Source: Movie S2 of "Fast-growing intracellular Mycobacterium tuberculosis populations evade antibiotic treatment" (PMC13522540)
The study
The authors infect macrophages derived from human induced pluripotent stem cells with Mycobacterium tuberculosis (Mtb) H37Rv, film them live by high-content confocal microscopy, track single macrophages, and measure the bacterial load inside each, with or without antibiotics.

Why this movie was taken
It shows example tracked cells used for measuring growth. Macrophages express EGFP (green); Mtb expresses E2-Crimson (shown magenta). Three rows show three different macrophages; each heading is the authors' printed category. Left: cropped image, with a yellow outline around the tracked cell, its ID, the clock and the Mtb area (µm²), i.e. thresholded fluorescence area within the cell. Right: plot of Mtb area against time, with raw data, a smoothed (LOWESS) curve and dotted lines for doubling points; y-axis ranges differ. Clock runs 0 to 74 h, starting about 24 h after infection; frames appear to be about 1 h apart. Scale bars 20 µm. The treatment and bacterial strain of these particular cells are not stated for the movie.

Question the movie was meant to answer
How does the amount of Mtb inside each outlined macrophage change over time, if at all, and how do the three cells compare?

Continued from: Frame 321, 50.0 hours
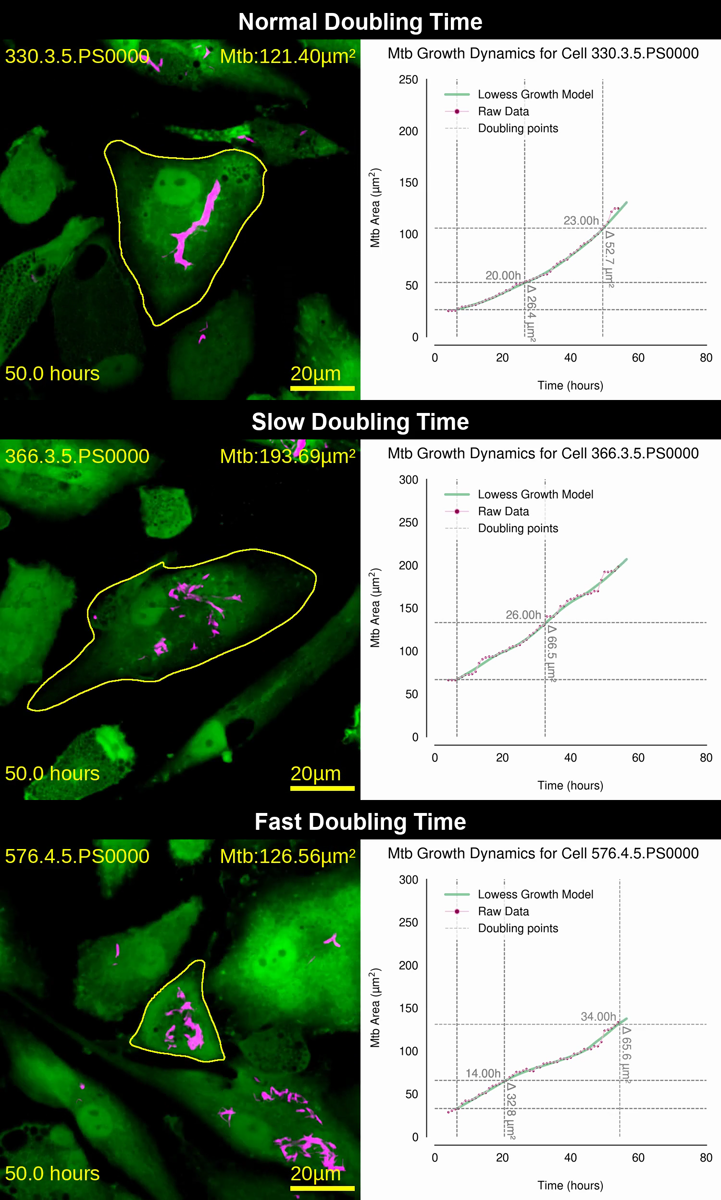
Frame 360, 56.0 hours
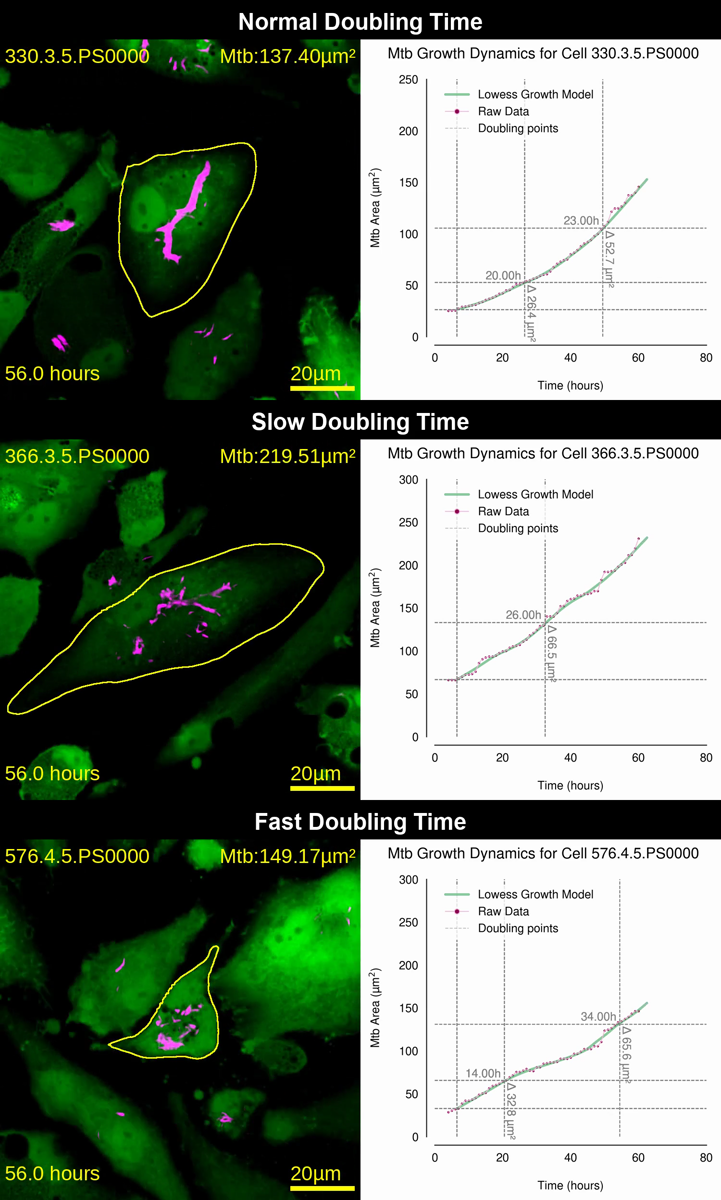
Mtb keeps multiplying in all three living hosts, and it now gains fastest in the third. That load rises at every step from 127 to 149 µm², near 25 hours per doubling, while the macrophage extends thin processes and keeps its bacilli clustered. My statement that "fast" describes only its early phase was too strong, although its pace since 19 hours is still near 31 hours.

Its heavily infected neighbour contracts into a granular body at 55 hours, then leaves only a small remnant with little bacterial signal. Death and detachment probably explain this, though cell movement is possible. The third host shows no sudden gain suggesting uptake of released bacilli.

The first host's bundle lengthens and thickens. Its 142 µm² at 53 hours came from an outline extending into a neighbour; the load ends at 137 µm², near 23 hours per doubling since 49 hours.

The second host stretches as its load wavers up to 220 µm², remaining near 36 hours per doubling since 12 hours: slower, but not arrested.

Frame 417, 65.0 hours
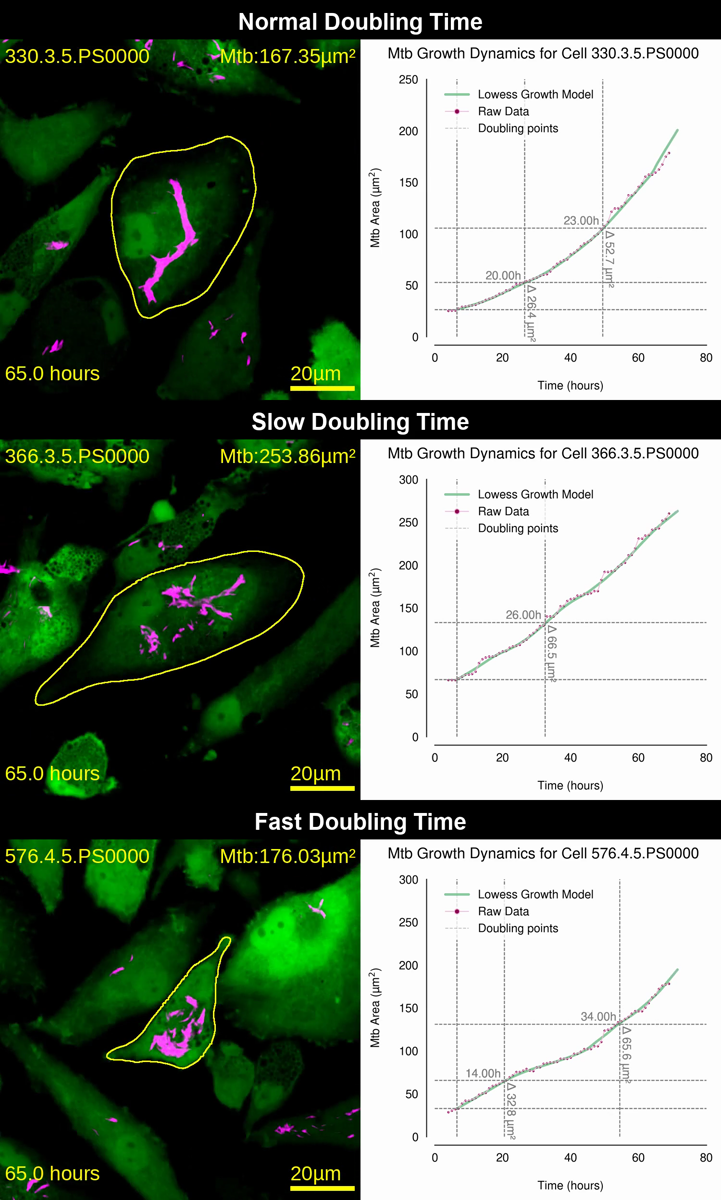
Mtb continues to accumulate in all three hosts, none of which shows signs of dying, but short-term rates no longer rank them reliably. The first host's load rises from 137 to 163 µm², slips to 154 at 64 hours and reaches 167 µm², near 32 hours per doubling since 56 hours. The cord lengthens, then turns and bends beside the nucleus, and the dip comes as it begins to bend, while the host stays spread and EGFP-filled. A lengthening cord fits continued division without separation; the apparent slowing could reflect stacked bacilli as easily as host restraint. From 57 to 61 hours a single rod lies across this host's edge, half outside it, then is lost from view. It may be an extracellular bacillus being taken up, but it is far too small to shape the curve.

The third host's load falls to 140 µm² by 57 hours, then climbs to 176 µm² as its bacilli form a denser cluster. My claim that it was gaining fastest relied partly on a high final reading; its pace since 19 hours is about 32 hours per doubling. Where its dead neighbour lay, a small bacterial clump persists without EGFP around it.

The second host shortens one pole as its branched cluster thickens and its load reaches 254 µm². It has added the most bacterial area, but from the largest starting load: roughly fourfold overall, against about sevenfold and 6.5-fold in the first and third. That supports slower proportional growth, near 37 hours per doubling since 12 hours, not containment.

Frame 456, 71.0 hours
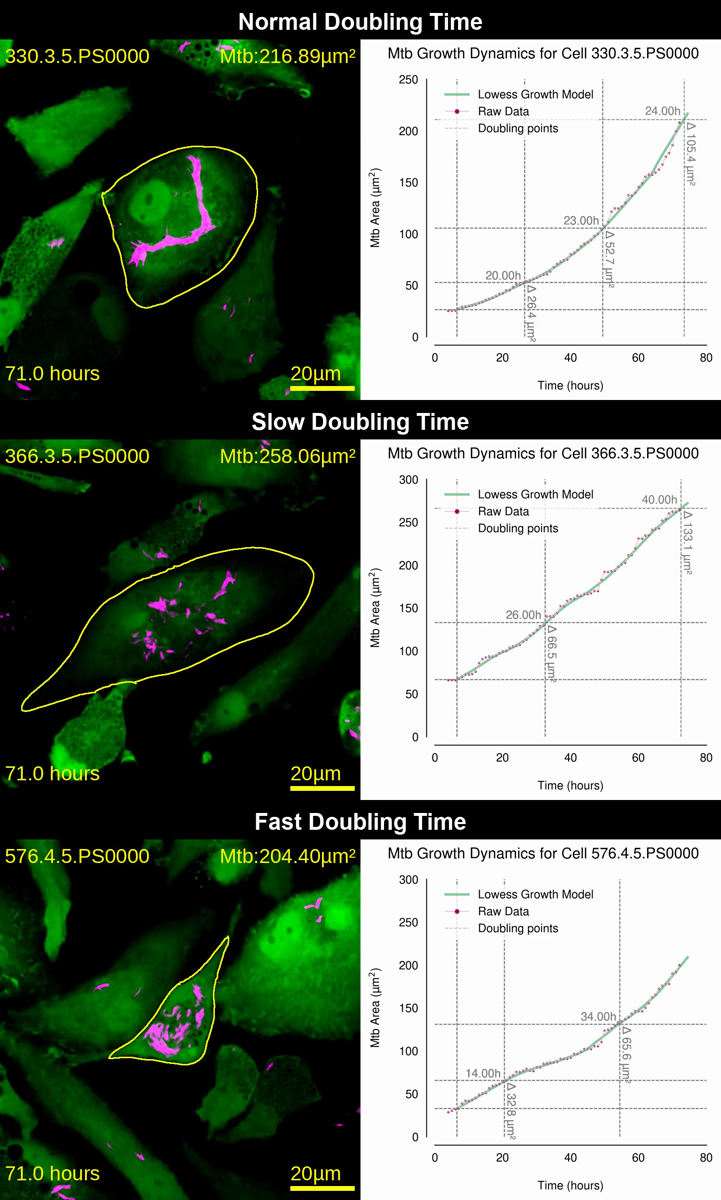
Mtb in the first macrophage regains its pace, so the slowing I noted at 65 hours was transient. Its load rises at every step, from 167 to 217 µm². The 16-hour doubling this implies probably includes easier detection, but the pace since 56 hours is near 23 hours. A third marked doubling takes 24 hours after intervals of 20 and 23, close to exponential growth with little sign of host restraint. The thick cord folds from a wide bend of about 130° into an L around the nucleus as the host rounds slightly but stays EGFP-filled.

The second host's load climbs to 281 µm², then falls to 258 µm² as its rods thin and dim within the same clusters, again favouring altered detection over killing. Its second marked doubling takes 40 hours after a first of 26, which strengthens "slow": its bacteria are taking progressively longer to double.

The third host keeps its bacilli clustered as its load rises from 176 to 204 µm², near 28 hours per doubling, and overall its gain (about 7.5-fold) still trails the first host's ninefold. Nearby, an elongated cell laden with scattered bacilli at 65 hours has lost its EGFP by 66 hours, leaving the bacilli with no visible host. Rupture probably explains this, so bacilli are again accessible for uptake by other cells.

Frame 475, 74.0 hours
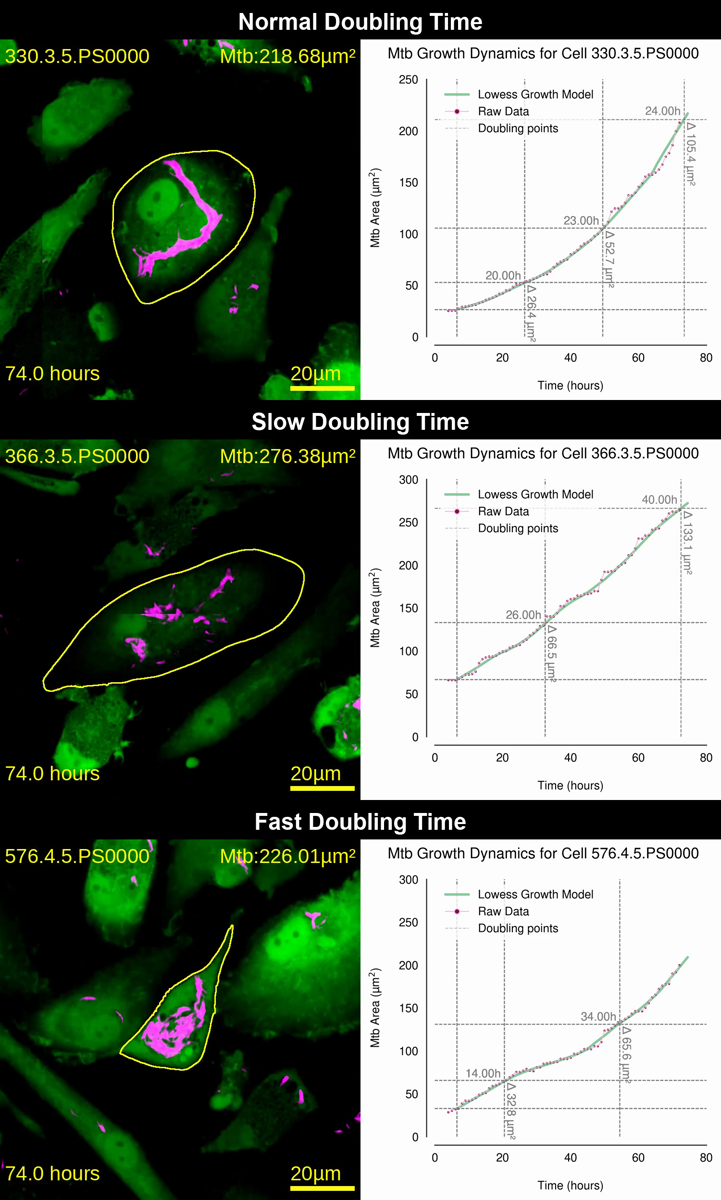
Mtb is still accumulating by the end in the second and third hosts, while the first pauses within measurement scatter. The first host rounds up slightly and its cord folds tighter, from a right-angled L to an acute bend of about 80° around the nucleus, as a stiff cord would if it were too long for the cell. Its load wavers from 217 to 223, then 215 and 219 µm². Folding can hide bacilli behind one another, so the pause need not be an arrest. My statement that it had regained its pace was premature: growth since 56 hours is nearer 27 hours per doubling.

The second host's load rises from 258 to 276 µm², still below its earlier 281, so this is mostly recovered signal. The third host's load rises at every step from 204 to 226 µm², although its bacilli look alternately dense and sparse, so one visible plane does not predict the measurement. Beside it, a smooth neighbour with no obvious bacteria becomes granular and shrinks, probably dying.

Over 74 hours loads rise about 9-, 4.4- and 8.3-fold, averaging doublings near 23, 35 and 24 hours. All three living macrophages permit net growth. "Slow" holds up, but "fast" mainly reflects the third host's early rise.

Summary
Each outlined human macrophage is a living niche in which engulfed Mtb multiplies, with E2-Crimson area standing in for load. All three hosts stay EGFP-filled and motile, repeatedly spreading and contracting over 74 hours, and none visibly collapses.

The first host's load rises from 24 to 54 µm² by 25 hours, 98 by 45 and 219 by 74. Its bacilli form one lengthening cord, folded to an acute angle around the nucleus by the end, probably because daughters stay attached. The second host begins with several rod groups and rises from 63 to 276 µm², its bacilli remaining in separate clusters. The third gains quickly at first (27 to 66 µm² by about 19 hours), slows to 99 at 45 hours, then accelerates to 226 as a dense mass fills much of the cell.

Many short dips reverse as the same bacilli reappear, often with the nucleus or a neighbour's bacteria dimming in the same frame or an image seam crossing the cell, favouring changed detection over killing. The visible plane shows only part of the measured bacteria and fluctuates far more than the printed load. The movie cannot show whether bacilli occupy phagosomes or cytosol.

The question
Mtb increases in all three macrophages: about 9-fold in the first, 4.4-fold in the second and 8.3-fold in the third, averaging doublings near 23, 35 and 24 hours. Marked intervals are 20, 23 and 24 hours ("normal"), 26 and 40 ("slow"), and 14 and 34 ("fast"). The 0, 25, 45 and 74 hour frames show this best.

The movie answers clearly that load rises, but only partly how the hosts rank. "Slow" holds up; "fast" describes mainly an early phase, some of it too rapid for division alone. Plotted curves run several hours ahead of the clock for much of the movie, so marked doublings cannot be dated from when they appear. Focus, overlap and outlines that take in neighbours blur hourly rates. A companion movie from the study labels cells that gain Mtb by uptake or by transfer, so small contributions of that kind are possible here too, though no tracked host shows a sustained jump that requires them.

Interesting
Bacterial architecture differs between hosts: one cord in the first, separate clusters in the second. Different compartments or numbers of founding bacilli could explain this. In other work, intracellular cords form in macrophages, and cords imaged in alveolar epithelial cells had free access to the cytosol (PMC10642369). The difference here is clear, its cause a guess. Galectin-3 and LAMP1 reporters, correlative electron microscopy and an ESX-1 mutant would test compartment; counting founders in 3D would test the alternative.

Growth is near exponential in the first host. In the second its pace lengthens from about 25 hours per doubling (0–19 h) through 31 to 41 (45–74 h). In the third it is phased: about 14, 44, then 28 hours. Some bacilli may stop dividing, or hosts may restrain them temporarily. I am moderately sure of the curves but not the cause, since stacking can hide growth. Single-bacillus replication reporters with volumetric imaging would separate these.

Death did not simply follow visible load. An infected neighbour of the first host shrivelled at 39 hours and fragmented by 40. A heavily infected neighbour of the third collapsed around 55 hours, another lost its EGFP between 65 and 66 hours, leaving bacilli with no visible host, and one without obvious bacteria shrank at the end, while the tracked hosts survived. In other work with primary human macrophages, Mtb barely grew in live cells (doubling over 100 hours) and quickly in dead ones (about 21 hours; PMC5319838), so growth this fast inside living hosts is notable. Confidence is low, because death is inferred and long tracks favour survivors. Membrane-integrity dyes and caspase reporters across all cells, including uninfected controls, would test this.

